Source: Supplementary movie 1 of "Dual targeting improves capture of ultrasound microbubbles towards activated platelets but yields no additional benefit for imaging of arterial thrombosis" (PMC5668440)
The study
The authors attach ligands to lipid-shelled, gas-filled microbubbles (up to about 5 µm) and test how they interact with activated platelets under flow, and in a mouse carotid thrombosis model. The ligands are sialyl Lewis a polymer, which binds selectins, alone or with an antibody to activated GPIIb/IIIa. Control bubbles carry unspecific IgG and an inactive polymer.

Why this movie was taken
It is one of three flow chamber movies. The dish is coated with fibrinogen and human platelets activated with ADP; microbubbles in buffer are pumped across it, with the chamber inverted because bubbles float. The movie has no individual caption or labels. From the figure order (control, sialyl Lewis a, dual) it is probably the control bubbles, at probably 15 dynes/cm², but this is unsure. Single panel, greyscale light microscopy, no fluorescent marker. The paper gives a camera field of 420 × 350 µm; no scale bar or clock is shown, and the frame interval is not stated.

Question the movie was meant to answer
How do microbubbles of this type behave as they pass over a layer of activated platelets under flow?

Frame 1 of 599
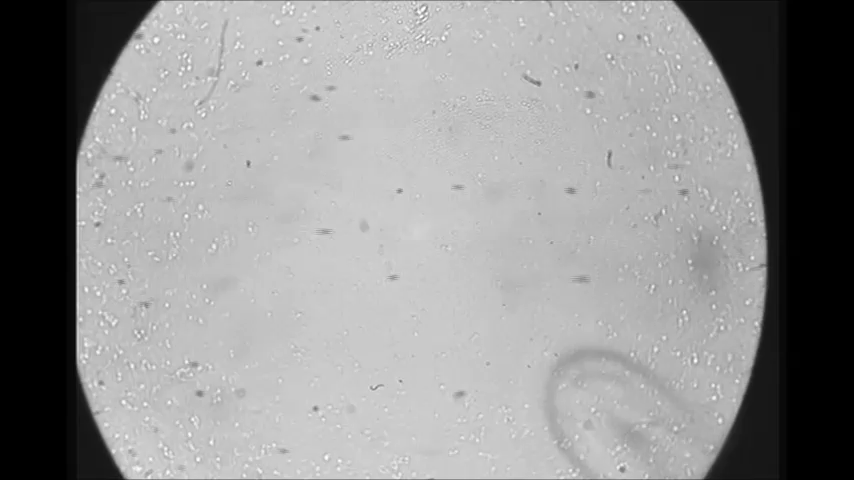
Platelets that have settled on fibrinogen form the target surface here, a simple stand-in for the face of a fresh thrombus. Resting platelets can hold immobilised fibrinogen through GPIIb/IIIa. ADP is known to shift that integrin to its high-affinity form, and, acting through P2Y1 and P2Y12 together, to bring P-selectin from granules to the surface (PMC7760858). Those two molecules are what the targeted bubbles are built to grip; control bubbles lack working ligands for either. Each gas-filled bubble floats up against the inverted platelet layer, so contact is frequent, and capture depends on whether bonds form fast enough and hold against shear drag.

The small, bright, refractile bodies are probably the adherent platelets, single or in small clusters. They stand out on the flanks and fade toward the brightly lit centre. The paper's other two flow movies show the same fade, yet bubbles stick in their centres too, so the lighting may hide central platelets and a bare-looking centre need not be bare. Activation itself cannot be seen without a marker.

Flow is already running: many dark bodies, probably microbubbles, are split into combs along one shared axis, because interlaced scanning caught them at two positions. Differing comb lengths suggest differing speeds, as expected if bubbles nearer the wall travel more slowly. Compact dark spots could be slow or attached bubbles, or debris; one frame cannot separate these, nor show flow direction.

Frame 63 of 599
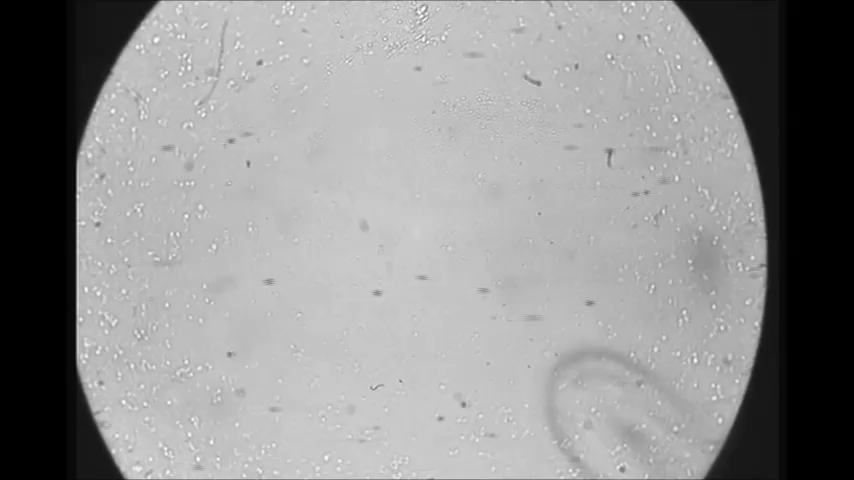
The microbubbles are mostly carried past the platelets, but one is stopped for a moment. Toward the chamber's side, a slow bubble drifts up to a few refractile bodies, probably platelets, loses its comb and sits beside one for about five frames near frame 40, then moves off faster than it came. A weak contact or simple blockage by the platelet would both fit, and control bubbles could show either.

Bubbles followed across the central area all travel the same way along the comb axis, the fastest about twice as fast as the slowest, without pausing. A bubble in flow near a wall normally lags the faster fluid farther out, so distance from the surface and bubble size probably explain the spread. Few platelets are visible there, so these paths say less about binding.

The adherent platelets keep their pattern, so their hold on fibrinogen, probably through GPIIb/IIIa, withstands this drag.

The compact spots from the first frame now separate: the central one was a slow bubble that moved on, while a few others stay fixed, as do the threadlike fragments. Having been there from the start, these could be debris or earlier attachments. A dark body now touching one fragment may simply be passing.

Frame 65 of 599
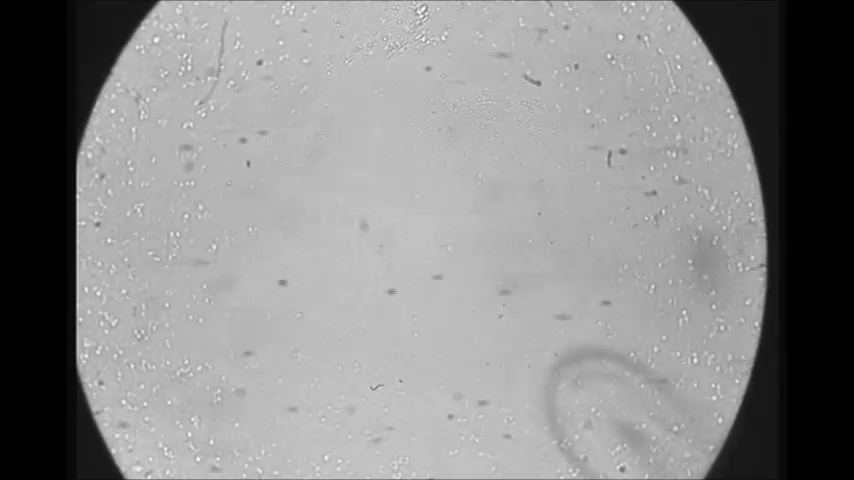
The microbubbles keep gliding past without catching, now in places where the platelets can test them. The dark body touching the threadlike fragment has moved clear of it downstream, so it was only passing. Several bubbles over the platelet-rich upstream flank also advance at each step, at speeds like those over the bare centre. If transient bonds were forming often, bubbles over platelets should lag or stutter, and these do not, though two frame intervals is a short test.

Across the whole field the fastest bubbles cover about three times the distance of the slowest, a wider spread than the twofold I gave for the centre. The fastest also show the longest combs. One bubble closes on a slower one just ahead until their images overlap; they probably travel at different heights, and nothing shows they stick.

The platelets and the earlier fixed spots hold their places, and I see no new attachment.

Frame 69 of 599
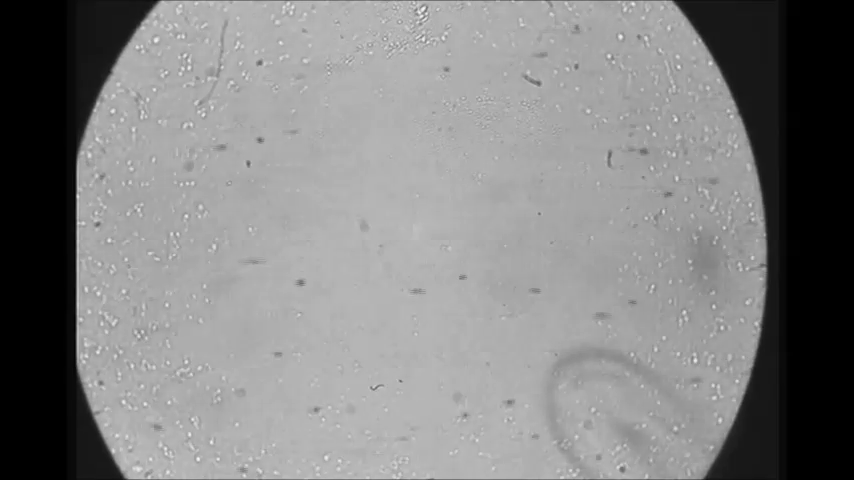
The microbubbles now cross the downstream platelet-rich flank too, and still none is held. Three over those platelets keep advancing, two at speeds matching the slowest bubbles over the bare centre and one nearly twice as fast. Another drifts off the upstream flank onto barer surface with no clear change of pace, although a bubble slowed by platelet bonds should speed up as it leaves them.

Across the field each bubble roughly keeps its own speed, with slow ones moving evenly rather than stopping and starting. That favours a fluid-mechanical cause, such as height and size, over repeated bond formation and rupture. The fastest bubbles are a weak test, since they probably travel too far from the surface to touch it. The slow ones are more telling, and even the slowest, over scattered platelets, moves on at each step.

The adherent platelets and earlier fixed spots hold their places. I see no new attachment, which fits control bubbles but cannot identify them.

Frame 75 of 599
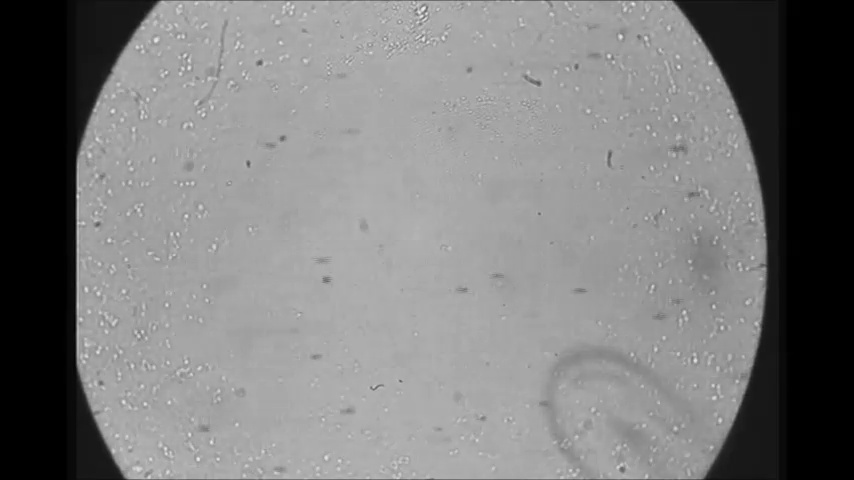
The microbubbles still leave the platelets, but one is briefly checked by them. Toward the chamber's side, a small bubble slides along a short row of platelets and comes to rest among them for about three frames, losing its comb, and is starting to slip past as the interval closes. Contact with the platelets probably caused this, though weak adhesion and blockage look alike here.

A second slow bubble crosses the downstream platelet-rich flank, and its steps shorten as it nears a chain of platelets there. Every bubble also halts together midway, but that is a repeated video frame, not adhesion.

Nearby, a faster bubble runs up behind a slower one until their images merge, then the pair spreads out along the flow and keeps moving. This looks like overtaking at a different height, without lasting bubble–bubble contact.

The speed spread is now about fourfold, wider than the threefold I gave earlier. Small size or a path close to the wall probably explains most slow travel, with brief platelet contacts adding to it in places.

The adherent platelets keep their pattern, and I see no lasting attachment.

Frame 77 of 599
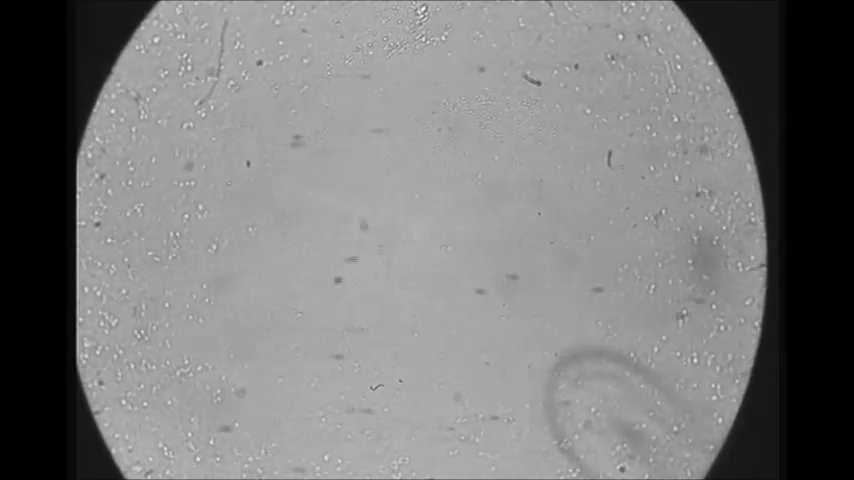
The microbubbles keep sliding past without lasting capture, and neighbouring bubbles show why speed alone is a poor sign of binding. Over the centre, two bubbles travel close together, one covering about two and a half times the other's distance, each in equal steps. Both cross the same surface, so height above the wall or size is the likelier cause, although few platelets can be made out there. The slower one also looks darker and more compact, probably because it runs nearer the surface, although less motion smear would also sharpen it.

Near the upstream flank, a faster bubble draws level with a slower one on an adjacent path; both keep moving, so they pass rather than stick together.

Two bubbles among the downstream platelets advance at ordinary speeds. A third, which had crossed that flank slowly, has reached a chain of platelets and shifts by less than half its earlier step. Platelets are therefore probably slowing it, by a brief weak contact or by standing in its way.

The adherent platelets hold their places, and I see no lasting new attachment.

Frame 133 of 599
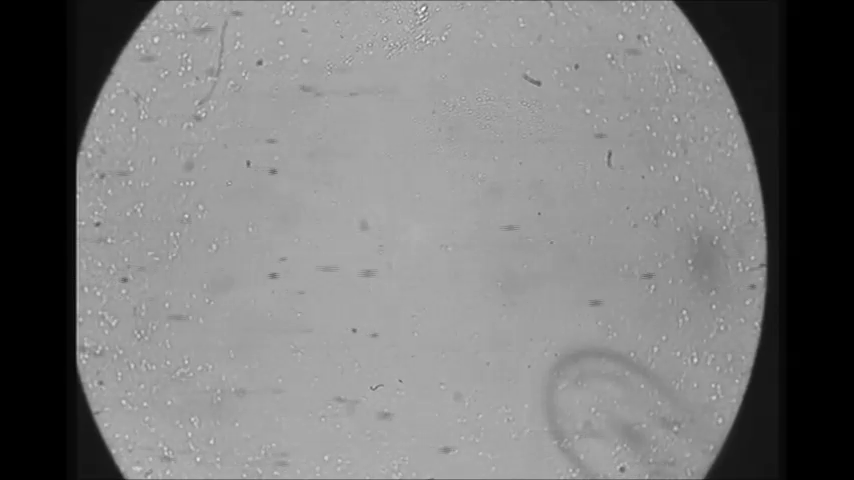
Platelets and debris check some microbubbles without keeping them. One bubble drifts up to the short curved fragment, stops against its upstream end for about six frames near frame 90, and slides off. It then stops again against an isolated platelet just downstream, slips round it by about frame 107, and passes over the fixed dark spot beyond. Two stops in a row by one bubble suggest that it travels close enough to touch the surface, with contacts too weak to hold.

The slow, compact bubble noted over the centre travels on to the first downstream platelets at a roughly steady pace. A neighbour holds a similar pace across the centre, then seems to drop to nearly half among the downstream platelets while still advancing; brief contacts or a path nearer the rough platelet layer could explain that, though its track is less certain there. The doubtful dark body on that flank has slipped past its platelets, so it was not firmly captured.

Over the centre, an oblique body resolves into two, probably overlapping bubbles drawing apart. The rear one shows no comb, so it is very slow or momentarily stopped.

More bubbles are now in view, especially upstream, yet none accumulate. The adherent platelets keep their pattern.

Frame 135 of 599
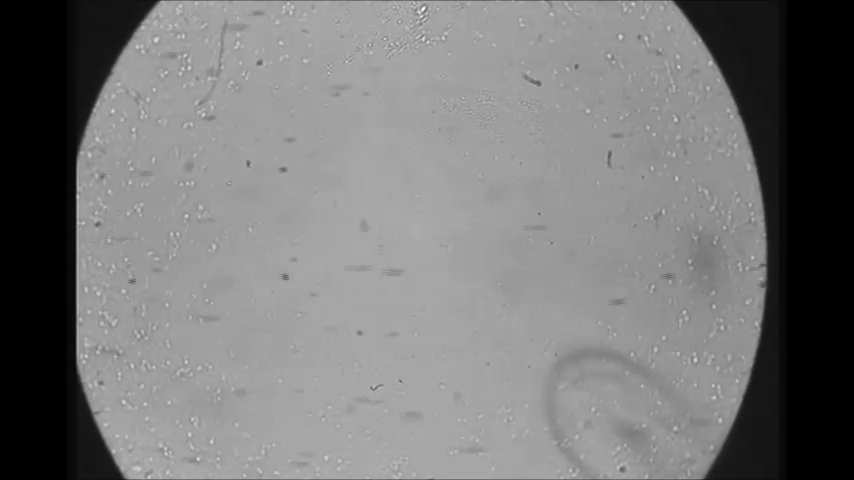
The microbubbles keep drifting over the platelets without capture, and the doubtful body from the last note can now be settled. The rear bubble of the separating pair was not stopped: it creeps forward at every step while its neighbour covers about three times the distance. Its slowness probably reflects rolling or sliding close to the wall, or small size; few platelets are visible beneath it, although some could be hidden by the central light. It brings the field-wide speed spread to roughly sixfold, wider than the fourfold I gave earlier.

Two slow bubbles test the platelets more directly. One moves off a platelet cluster at the end of the long threadlike fragment, and another crosses the upstream flank in nearly equal steps. Both match slow bubbles over the centre, so any selectin or GPIIb/IIIa contacts are too brief or weak to show in so short a time. Elsewhere a faster bubble overtakes a slower one on an adjacent path, and they do not stick together.

The adherent platelets and earlier fixed spots hold their places, and I see no new attachment.

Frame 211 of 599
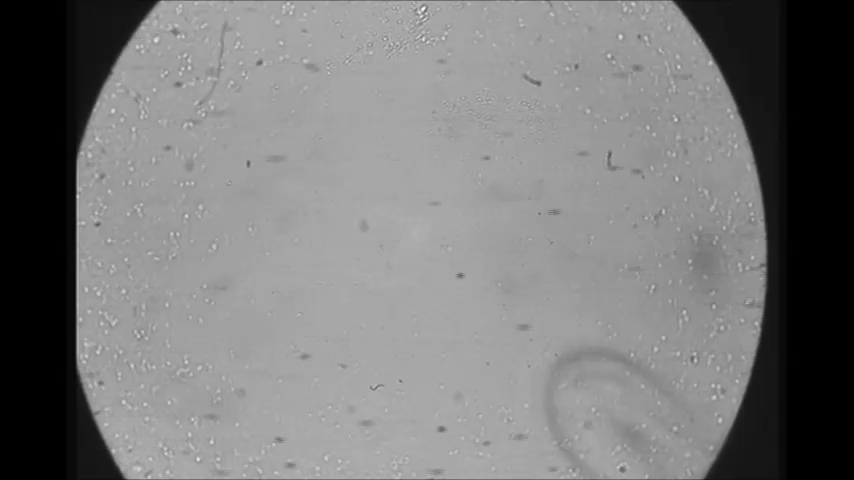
A microbubble now stops in the open centre, where no platelet can be made out, and leaves again. It slows over the first frames, sits round and uncombed from about frame 142 to 148, then drifts on. With nothing visible to block it, it probably touched the surface, either a platelet hidden by the bright central light, the fibrinogen coat or a scrap of debris; a brief hold of this kind could be nonspecific.

A slow pair tests whether bubbles stick to each other. Over the centre, a rear bubble moving about a third faster closes on a darker one until their outlines touch, then goes ahead. By the end a gap has opened again, so they probably slid past each other at slightly different heights. The trailing one now overlaps the small threadlike fragment beside the downstream platelets, probably in passing, as another body did earlier.

Several separate bubbles cover more ground in the last step than in the one before. Uneven frame timing explains such shared changes better than release from platelet bonds.

A dark spot against platelets on the downstream flank is newly evident, but one sighting cannot separate passage from attachment. The adherent platelets hold their places, and bubbles do not build up around them.

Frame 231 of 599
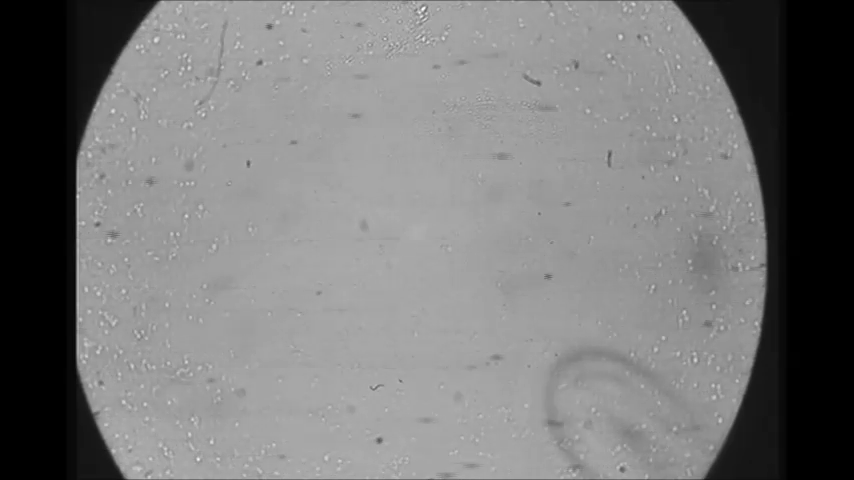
The microbubbles still travel through both platelet-rich flanks without being held, and two of them test the surface well. A slow, compact bubble on the upstream flank covers about the same distance over crowded platelets as a similar bubble over the centre, so any drag from selectin or GPIIb/IIIa contacts is too small to show in this pair. A bubble about twice as fast leaves the centre and reaches the downstream platelets without losing speed. Another, nearer the threadlike fragments, seems to shorten its steps by roughly a third as it meets those platelets, but does not stop. Wall roughness, a change in height or fleeting contacts could each explain that.

The bubble overlapping the small threadlike fragment has gone, so it was only passing, and the doubtful dark spot on the downstream flank no longer stands out, which argues against firm capture. Elsewhere a faster bubble catches a slower one until their images overlap; whether they touch is not yet clear.

The adherent platelets and long-standing fixed spots hold their places, and bubbles still do not accumulate.

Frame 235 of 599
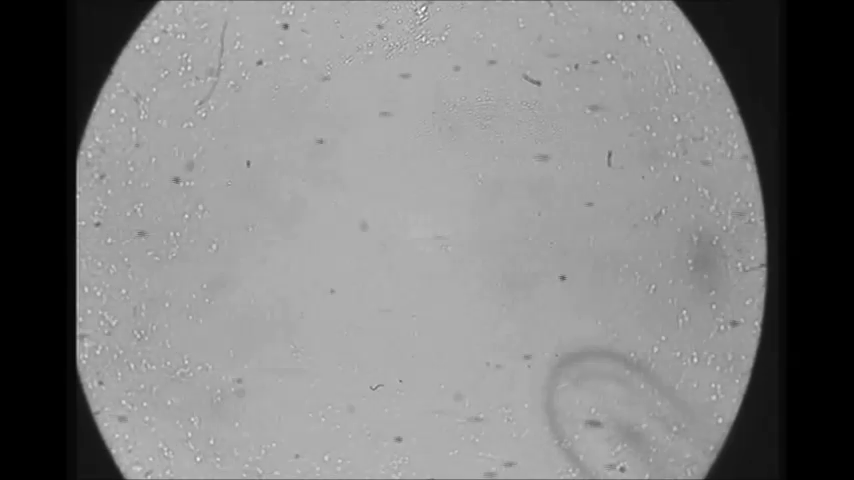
In this short interval, microbubbles over platelets travel about as fast as those over the centre. Two bubbles on the crowded upstream flank, one over the centre and one among the downstream platelets cover nearly the same distance, and another downstream goes about a quarter farther. Frequent selectin or GPIIb/IIIa bonds should slow those over platelets selectively, but five bubbles over a few frames cannot exclude a small drag, or brief bonds.

The slowest two move at about the same pace although one looks much smaller, so height above the wall probably matters as well as size.

Near the short curved fragment, a bubble overlapping a fixed dark spot slides off downstream while the spot stays, so contact, if any, did not hold it. Bubbles on both kinds of surface alike advance less at the end, pointing to frame timing rather than adhesion.

The adherent platelets keep their pattern, and I see no new attachment.

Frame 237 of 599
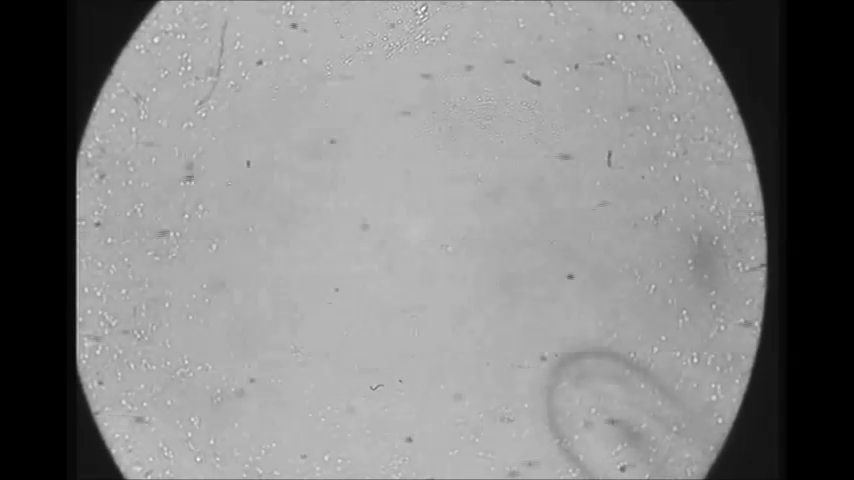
The microbubbles continue over the platelets without being held. The smallest clear bubble creeps across the centre, where few platelets are visible. Meanwhile, a bubble among crowded platelets on the upstream flank covers about four times its distance, matching fast bubbles elsewhere. Another bubble on that flank and one on the downstream flank travel at an intermediate pace, like one over the centre. Size and height above the wall therefore probably set most of the pace; two frame intervals are too short to reveal a small drag or very brief bonds through selectin or GPIIb/IIIa.

A compact bubble nearing the downstream platelets advances in nearly equal steps, with no sign of repeated catching and release. Farther toward the chamber's side, another seems to run up to a fixed dark spot until their images overlap; passage and contact cannot yet be separated.

The adherent platelets and earlier fixed spots hold their places, and I see no definite new attachment.

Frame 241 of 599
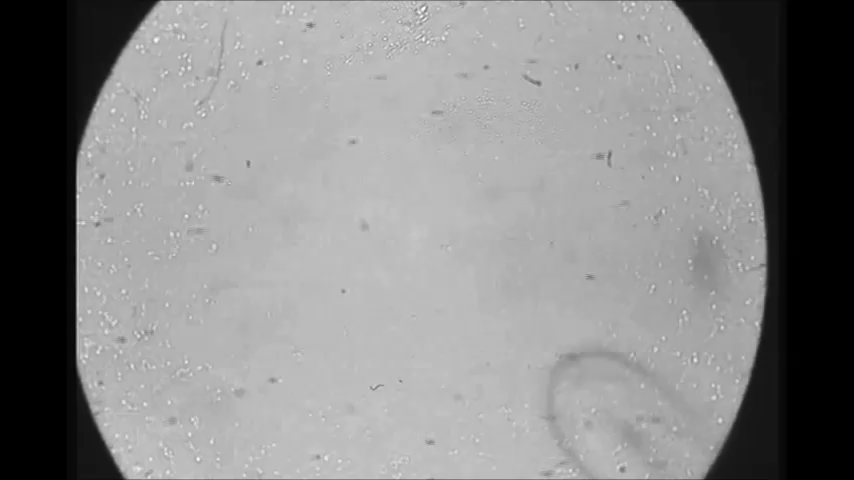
The microbubbles keep passing the platelets without being held, and fast and slow ones now cross both kinds of surface. Three bubbles over the upstream flank outpace two over the centre, yet other slow bubbles creep among upstream platelets and the fastest of all cross the centre. Such mixing points to size and height above the wall as the main controls, and leaves any drag from selectin or GPIIb/IIIa bonds too small to pick out in so few frames. The small bubble over the centre still creeps at roughly a fifth of the fastest pace.

A bubble nearing the small upright fragment advances steadily until it almost touches it; only later frames can show whether it is held. Bubbles in separate areas lengthen and shorten their steps together, and the last step covers no extra distance despite spanning two frame numbers. That supports frame timing, rather than adhesion, as the cause of such shared changes.

On the downstream flank, one dark body newly stands out beside platelets; a single sighting cannot show attachment. The adherent platelets and long-standing fixed spots hold their places.

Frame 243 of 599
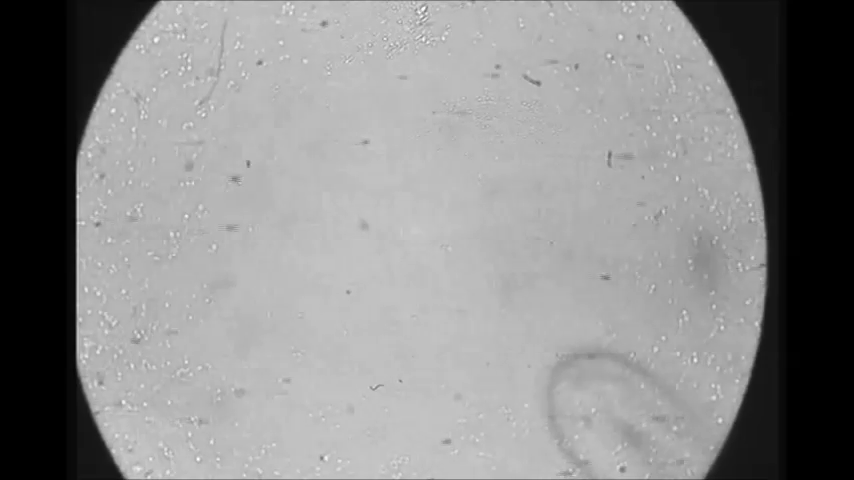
The microbubbles still pass without being lastingly held, and the doubtful contact from the last note can be settled. The bubble that almost touched the small upright fragment crosses its image and emerges downstream in nearly equal steps, while the fragment stays put. It probably passed at a different height; any touch was too weak to slow it. The dark body beside downstream platelets is no longer evident there, so firm capture is unlikely.

Bubble speeds still differ widely: a fast bubble leaving the platelet-rich upstream flank covers about four to five times the distance of the small bubble creeping over the centre. Another very slow bubble, toward the chamber's side, creeps up to a platelet and comes to rest against its upstream face by the end. That looks like contact with the platelet itself, by blockage or a weak bond, whereas the central bubble's creeping probably reflects near-wall drag.

The adherent platelets and long-standing fixed spots hold their places, and I see no lasting new attachment.

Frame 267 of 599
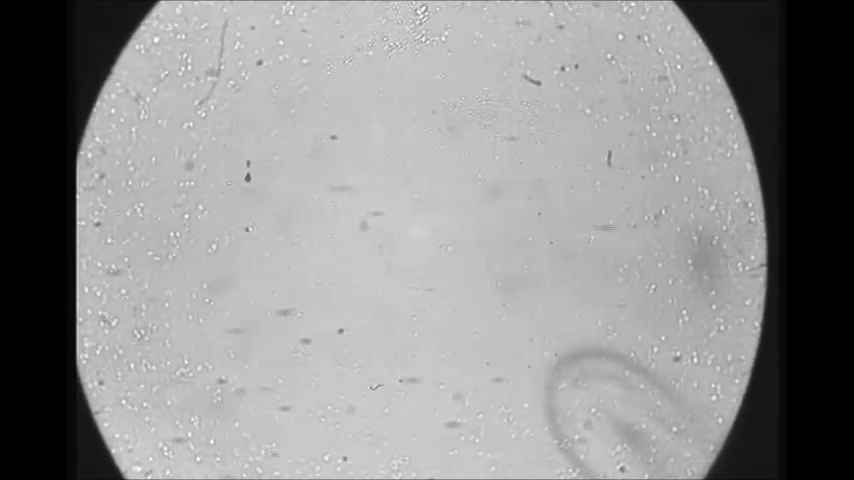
A microbubble has now been held for longer than any before it. At the last note this bubble was still drifting off the upstream flank; within two or three frames it stopped beside the small dark spot at the edge of the centre, and it stays while neighbours pass. Few platelets are visible there, so debris, a hidden platelet or nonspecific contact with the surface could each hold it; its tapered outline may mean that a smaller body is stuck to it.

Platelets themselves now stop several bubbles briefly. An isolated platelet across the flow from the held bubble halts a large bubble for two or three frames, and a smaller one has just come to rest against the same platelet. Another halts against an upstream platelet and leaves. Toward the chamber's side, a small bubble clings to one platelet, slides round its flank and catches on the next. Sliding round a platelet shows real contact; weak adhesion and blockage would both do this. Near the curved fragment, one more has just stopped against a platelet.

Most bubbles leaving the crowded upstream platelets still keep moving, so lasting capture remains rare, and brief nonspecific stops do not contradict control bubbles.

